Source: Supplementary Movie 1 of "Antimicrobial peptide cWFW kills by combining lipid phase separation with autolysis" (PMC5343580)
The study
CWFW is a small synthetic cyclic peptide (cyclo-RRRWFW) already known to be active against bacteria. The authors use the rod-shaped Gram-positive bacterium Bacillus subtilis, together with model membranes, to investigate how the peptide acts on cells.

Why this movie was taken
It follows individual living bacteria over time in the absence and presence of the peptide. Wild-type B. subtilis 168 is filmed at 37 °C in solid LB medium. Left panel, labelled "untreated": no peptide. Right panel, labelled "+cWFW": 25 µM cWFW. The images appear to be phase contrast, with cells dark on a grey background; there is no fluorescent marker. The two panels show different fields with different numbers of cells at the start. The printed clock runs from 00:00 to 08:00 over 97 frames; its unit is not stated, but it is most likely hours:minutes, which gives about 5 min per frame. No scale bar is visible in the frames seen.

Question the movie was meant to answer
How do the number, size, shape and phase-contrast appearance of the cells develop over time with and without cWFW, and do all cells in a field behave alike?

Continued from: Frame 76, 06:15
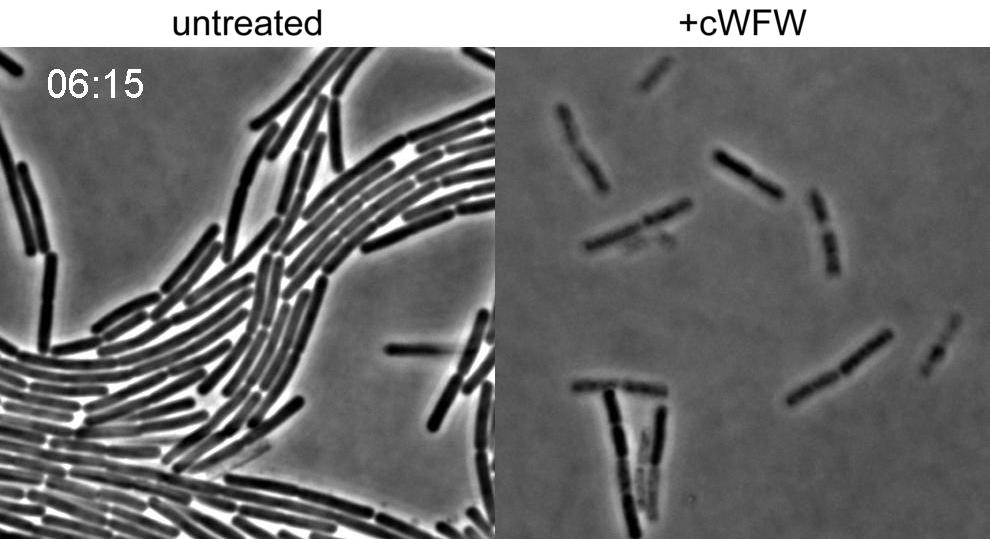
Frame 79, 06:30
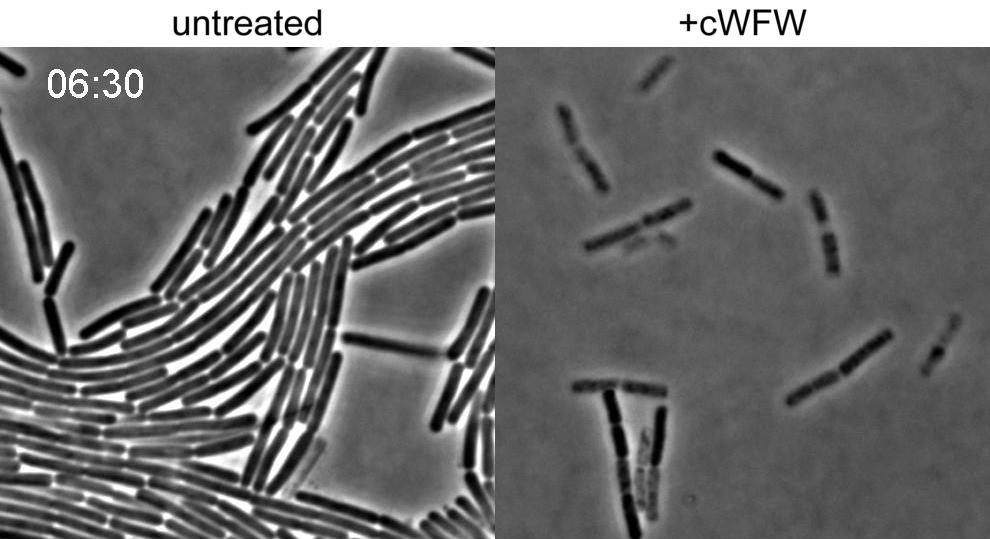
The untreated incoming array now rams end-on into the upper part of the bundle and displaces the elbow rows between them. By 06:25 its poles nearly line up with those of the upper rows, and the elbow cells have become a separate block. That block moves outward and turns steeper, mostly after 06:20. Growth pressure is thus sorting the cells into aligned domains, probably because the weakened septal links no longer hold the elbow to its old neighbours.

On the other side, the lowest cell of the free-standing chain hinges at its middle between 06:20 and 06:30, so it had already divided. The loose upper chains swing in, closing the gap beside the bundle.

The once-blurred rod emerges, sharp and dark, and reaches the block, confirming an intact cell rather than lysis debris. The faded stalled cell travels with its neighbours yet stays faint and outlined, consistent with lost contents.

Under cWFW, the lower cell of one linked pair is now slightly shorter and wider than an hour before, with patchy contents. The change is small, but a wall that is weakening at arrested turgor could begin this way. The other cells change little.

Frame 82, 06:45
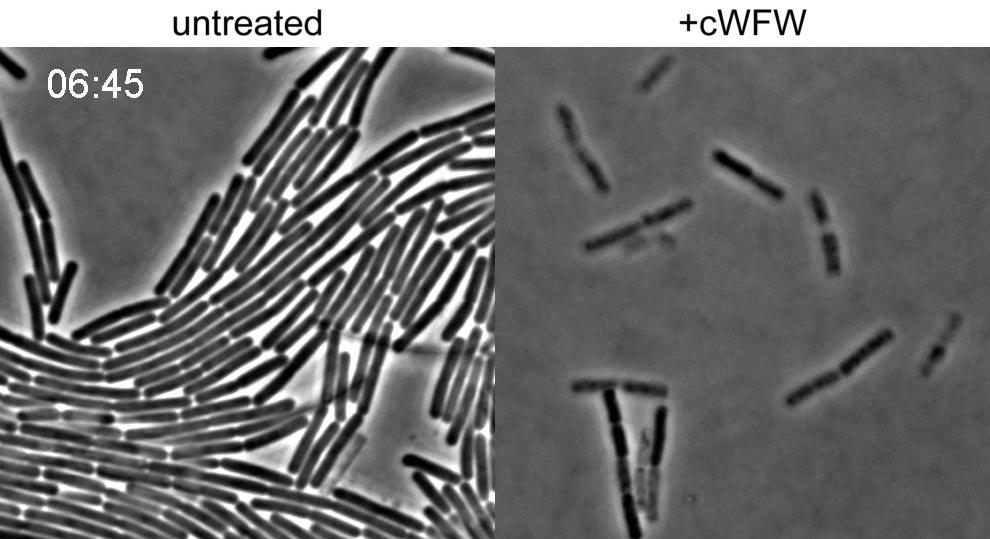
Untreated growth now rotates the displaced block into alignment with the bundle and pushes cells across one another into a second layer. The block's steep rods tilt toward the incoming array, and its upper and lower cells part at their junctions by 06:40. The outer rods beside it swing steeply, fastest between 06:40 and 06:45, and the facing group closes in, so the open space shrinks. Crowding, probably more than elongation itself, drives these rapid turns.

The block moves across the emerged rod, which stays visible through its neighbours but blurs as it leaves their plane. Another blurred rod crosses the lower cells. Such displaced cells look dark and diffuse, whereas the faded stalled cell keeps a crisp outline, further favouring lost contents there. In the free-standing chain, the hinged daughters separate by 06:35 and then slide side by side, completing that separation.

Under cWFW, no cell multiplies or moves, but the lower cell of one linked pair goes on shortening and widening while its contents stay enclosed. Its neighbours keep their width, so this looks like a local change in that cell's wall or protoplast rather than a change of focus.

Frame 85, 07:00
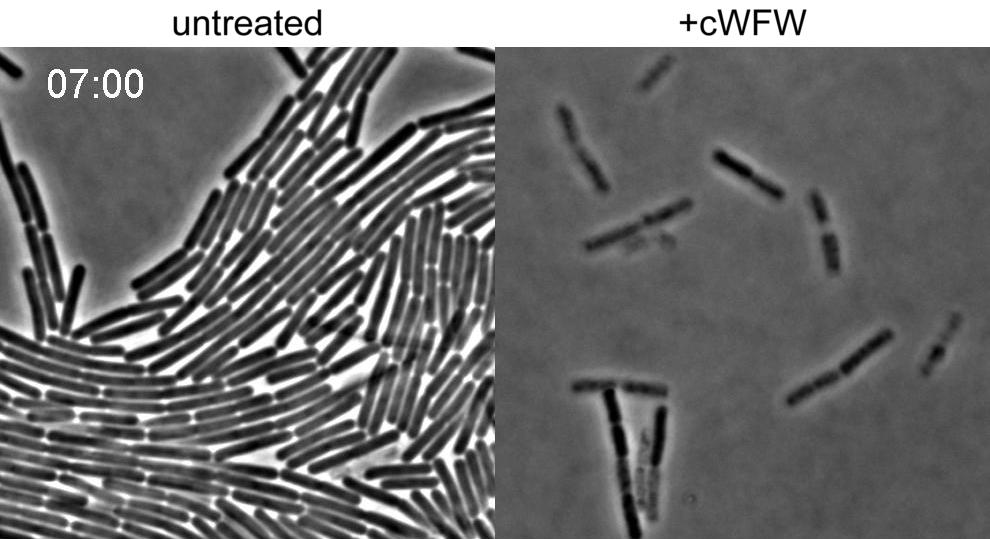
Untreated growth closes the last large gap beside the displaced block, and the block splits between two alignment domains. Its upper rods turn almost upright and pack against the facing group. Its lower rods part from them and rotate toward the incoming array, nearly parallel to it by 07:00. The gap narrows fastest between 06:50 and 06:55, so collective displacement probably contributes more than elongation over those minutes. Rods still cross beneath or above others at the seam, showing that realignment has not relieved all the crowding.

The faded stalled cell is swept around with the lower rods, and its crisp outline breaks into faint, grainy material after 06:50. This further supports a lysed cell whose emptied wall is now being crushed or degraded. At the bundle's free margin, an outer pair tips outward by 07:00, and clearer junctions among shorter cells suggest continued septation and daughter separation.

Under cWFW, the lower cell of one linked pair keeps deforming: by 07:00 it is about a sixth shorter and correspondingly wider than two hours earlier. The other cells neither multiply nor move, and few change visibly in fifteen minutes.

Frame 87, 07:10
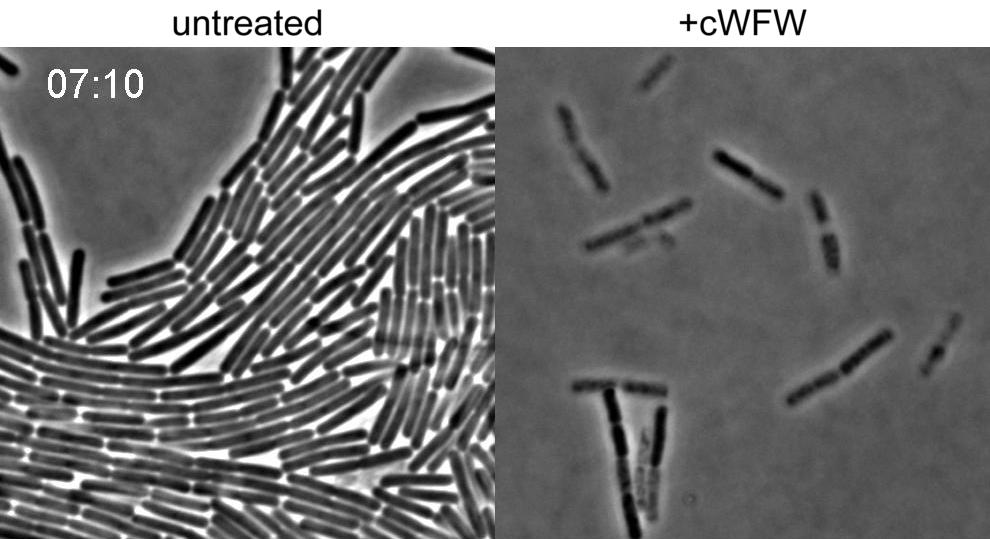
Untreated growth now vents crowding at the bundle's free margin, where no neighbour resists it. The outer pair that had begun to tip swings out toward the open space, mostly by 07:05, while an inner rod slides out beneath it, leaving a small fan of nearly parallel rods. They hinge at the junctions with the margin cells above, so pressure from the rows behind, rather than their own elongation, probably turns them.

Farther in, the diagonal rows slide against the curved lower rows and open a small wedge between the domains, while the gap below those curved rows narrows. Packing is thus redistributed rather than simply tightened. At the seam, rods still lie across the upright group, so overlap between layers persists. The grainy remnants of the probable lysed cell remain, without taking up a rod shape again.

Under cWFW, the deforming cell shortens further and becomes visibly broader at its upper end by 07:10, with a faint tail where its lower end had been. Its dense contents are probably drawing back from that pole. The other cells remain arrested.

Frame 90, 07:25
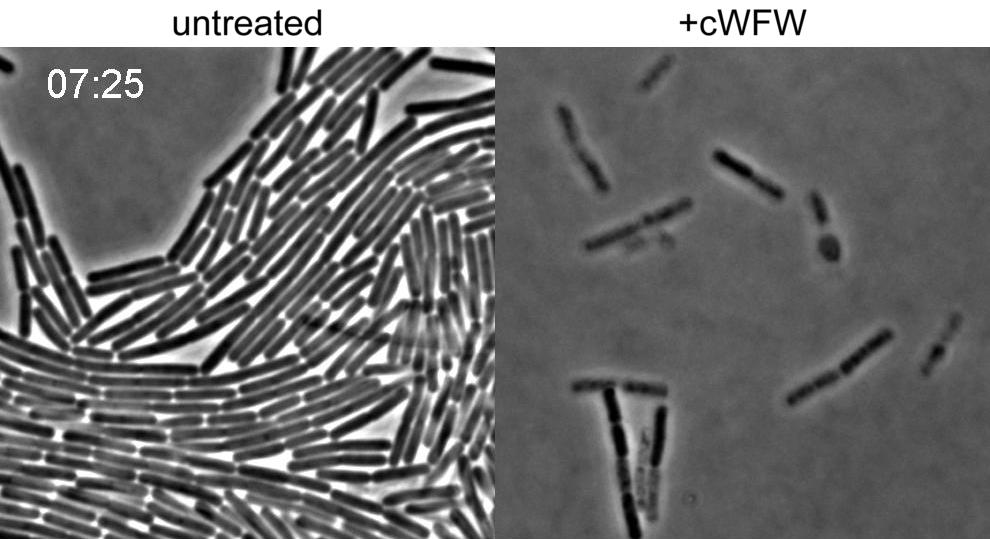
One cWFW-treated cell now loses its rod shape, after shortening and widening gradually for about an hour. The lower cell of a linked pair draws in further by 07:15, leaving a faint tail at its lower end, then by 07:20 rounds abruptly into a body with a small point, about a quarter shorter and a quarter wider than five minutes before, and stays so at 07:25. Only the wall holds a rod against rounding, so it has probably been weakened and then breached or cut. Autolysins are candidates, because in respiring *B. subtilis* the proton motive force keeps the wall acidic and holds them in check (PMC4729933); whether cWFW removes that restraint is not shown here. The body keeps most of its contrast, so its contents remain largely enclosed, perhaps because turgor had already dropped. Its partner and the other cells keep their rod outline.

Untreated cells keep rearranging under growth pressure. An upright rod at the open margin swings into line with the adjacent chain between 07:15 and 07:20, probably pushed by neighbours. At the seam, overlap spreads as upright poles ride across the rods below, so second-layer growth continues.

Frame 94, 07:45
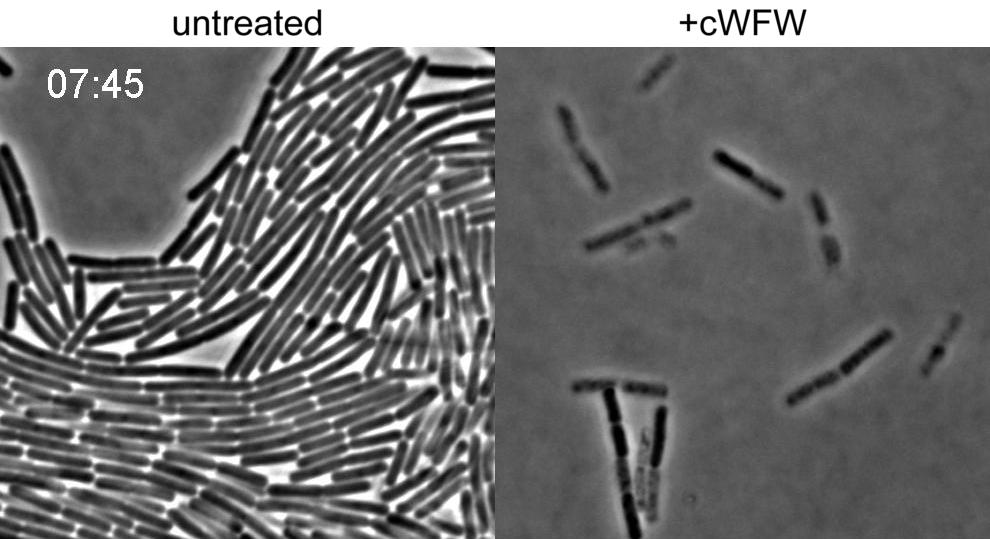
The misshapen cWFW-treated cell now loses part of its contents. It stays a dense, rounded body until 07:30, then by 07:35 is narrower, longer and paler, with roughly a quarter of its total contrast gone; it fades only a little more by 07:45. A drop within one five-minute interval suggests a sudden opening of the membrane or outflow through the wall breach rather than slow leakage, but it remains darker than the emptied remnants elsewhere in the field, so the release is partial. The partial return of a rod outline favours a membrane-bounded protoplast that had bulged through a local wall defect and then shrank, over collapse of the whole wall, though the resolution leaves this uncertain. Its partner and the other treated cells do not multiply.

Untreated crowding is relieved partly by another sudden slip. Between 07:30 and 07:35 the upright group splits at the seam: its inner rods tilt and part from the rods below them, exposing an oblique rod in the gap. Dark, thickened poles there suggest tilting or overlap, so second-layer growth persists. The curved lower rows advance more steadily, nearly closing the wedge-shaped space beyond their tips by 07:45.

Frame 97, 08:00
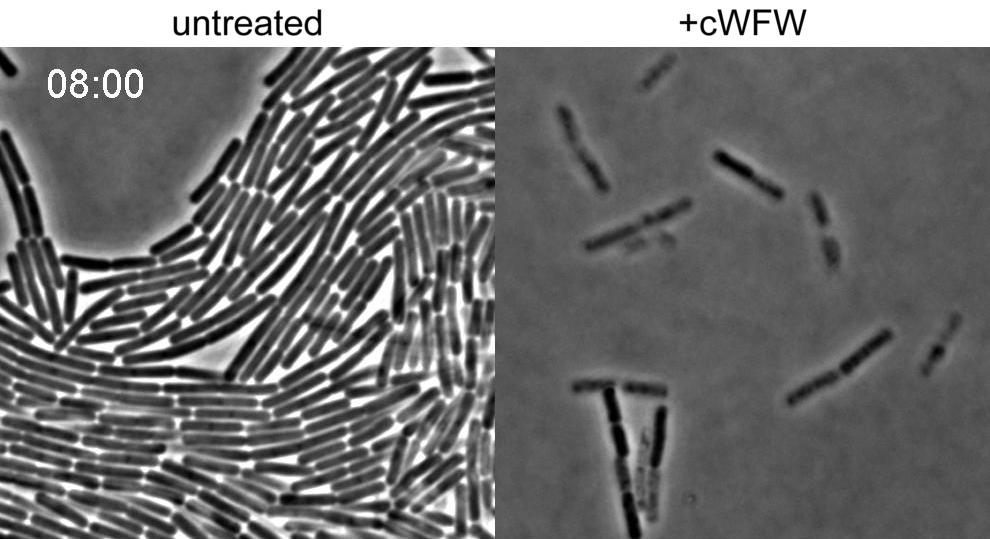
Untreated cells are still growing into an already packed layer, so crowding keeps turning rods and pushing some out of plane. At the seam, a rod beside the upright group swings upright and darkens between 07:55 and 08:00, partly covering the oblique rod that the last slip exposed. A blurred rod shadow still crosses the diagonal rows, so the second layer persists there too. Those rows also show clearer junctions, as expected from continued septation and daughter separation.

Under cWFW, the deformed cell remains a partly emptied, roughly rod-like remnant, and no cell multiplies. Over the whole film, the peptide nearly stops growth in every visible cell: the rods that can be followed gain at most about 12%, spread over the first five hours. Density loss is widespread but very uneven. Most cells are now grey, about five are little more than outlines, and only about four are still black. This fits disrupted membrane functions, with wall breakdown by autolysins probably following in some cells. Cells that stay dark have kept dense contents but are not necessarily alive; none resumes growth.

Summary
*Bacillus subtilis* grows by inserting wall along its sides, dividing at septa and later splitting linked daughters, all of which depend on an energised, organised membrane. Untreated cells lengthened at near-constant width, doubling in about 70 min at first, about 40 min from 01:00 to 02:40, and about 65–85 min after 04:20. Long chains bent and folded (03:40–04:15). As septation shortened the cells, junctions hinged and parted (04:50–06:05). Their growth then drove sliding, realigned domains and overlap into a second layer until 08:00.

Cells with 25 µM cWFW did not multiply. They lengthened by at most about 12%, spread over roughly the first five hours. Density loss was field-wide but uneven. One short cell paled from about 00:20; many others greyed slowly from 02:00–02:40 onward; one collapsed between 03:10 and 03:15; another stayed black until about 05:10 and then greyed. About four of some 23 cells were still black at 08:00. One cell shortened and widened from about 06:00, rounded at 07:20 and lost about a quarter of its contrast by 07:35. In earlier work cWFW killed without permeabilising the membrane (PMC4398456), so the later losses here may follow arrest and wall failure rather than peptide pores. Probably cWFW disables membrane-dependent growth first, and leakage or wall failure follows unevenly.

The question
The movie answers clearly for number, size and phase appearance, and partly for shape. Untreated cells grow from a few rods (00:00) to a crowded layer (08:00), helped by cells entering the field. They remain phase-dark rods, though shorter later and with several probable lyses (03:15–03:20, 03:30–03:35, 04:10–04:15). One cell that stopped lengthening beside the first lysis faded at 05:50–06:05. Treated cells do not multiply and barely lengthen. Most keep a rod outline, but they lose density to different extents (compare 00:00, 03:40, 05:50 and 08:00), and one loses its shape (06:00–07:35). Treated cells share growth arrest but not the timing or extent of density loss. Small early losses are hidden because most cells are displayed fully black. The movie shows one field per condition and one dose, and reveals neither mechanism nor viability.

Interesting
1. Linked treated cells diverge: in one pair, one cell is still very dark at 08:00 while its partner is grey. Peptide load, membrane state or cell-cycle stage may differ between sisters. The difference is clear; its cause is unknown. Fluorescent cWFW with a membrane-potential dye and propidium iodide, tracked by lineage, would test this.

2. Treated cells become patchy, with a dense body persisting in the isolated rod (04:15–08:00). This could be a condensed nucleoid or aggregated cytoplasm left after leakage. I am confident of the patchiness, not its identity. DNA, membrane and cytoplasmic-protein labels, then electron microscopy, would distinguish them.

3. One treated cell deforms slowly for over an hour, rounds (07:20) and then partly empties (07:30–07:35), hours after arrest. Autolysins may have weakened and breached its wall, letting a protoplast bulge out; in respiring cells the proton motive force restrains these enzymes (PMC4729933). This is a single event, so confidence is low. Filming *lytC lytD* or *lytE* mutants with membrane and wall labels would test it: bulging should become rarer if these enzymes cause it.

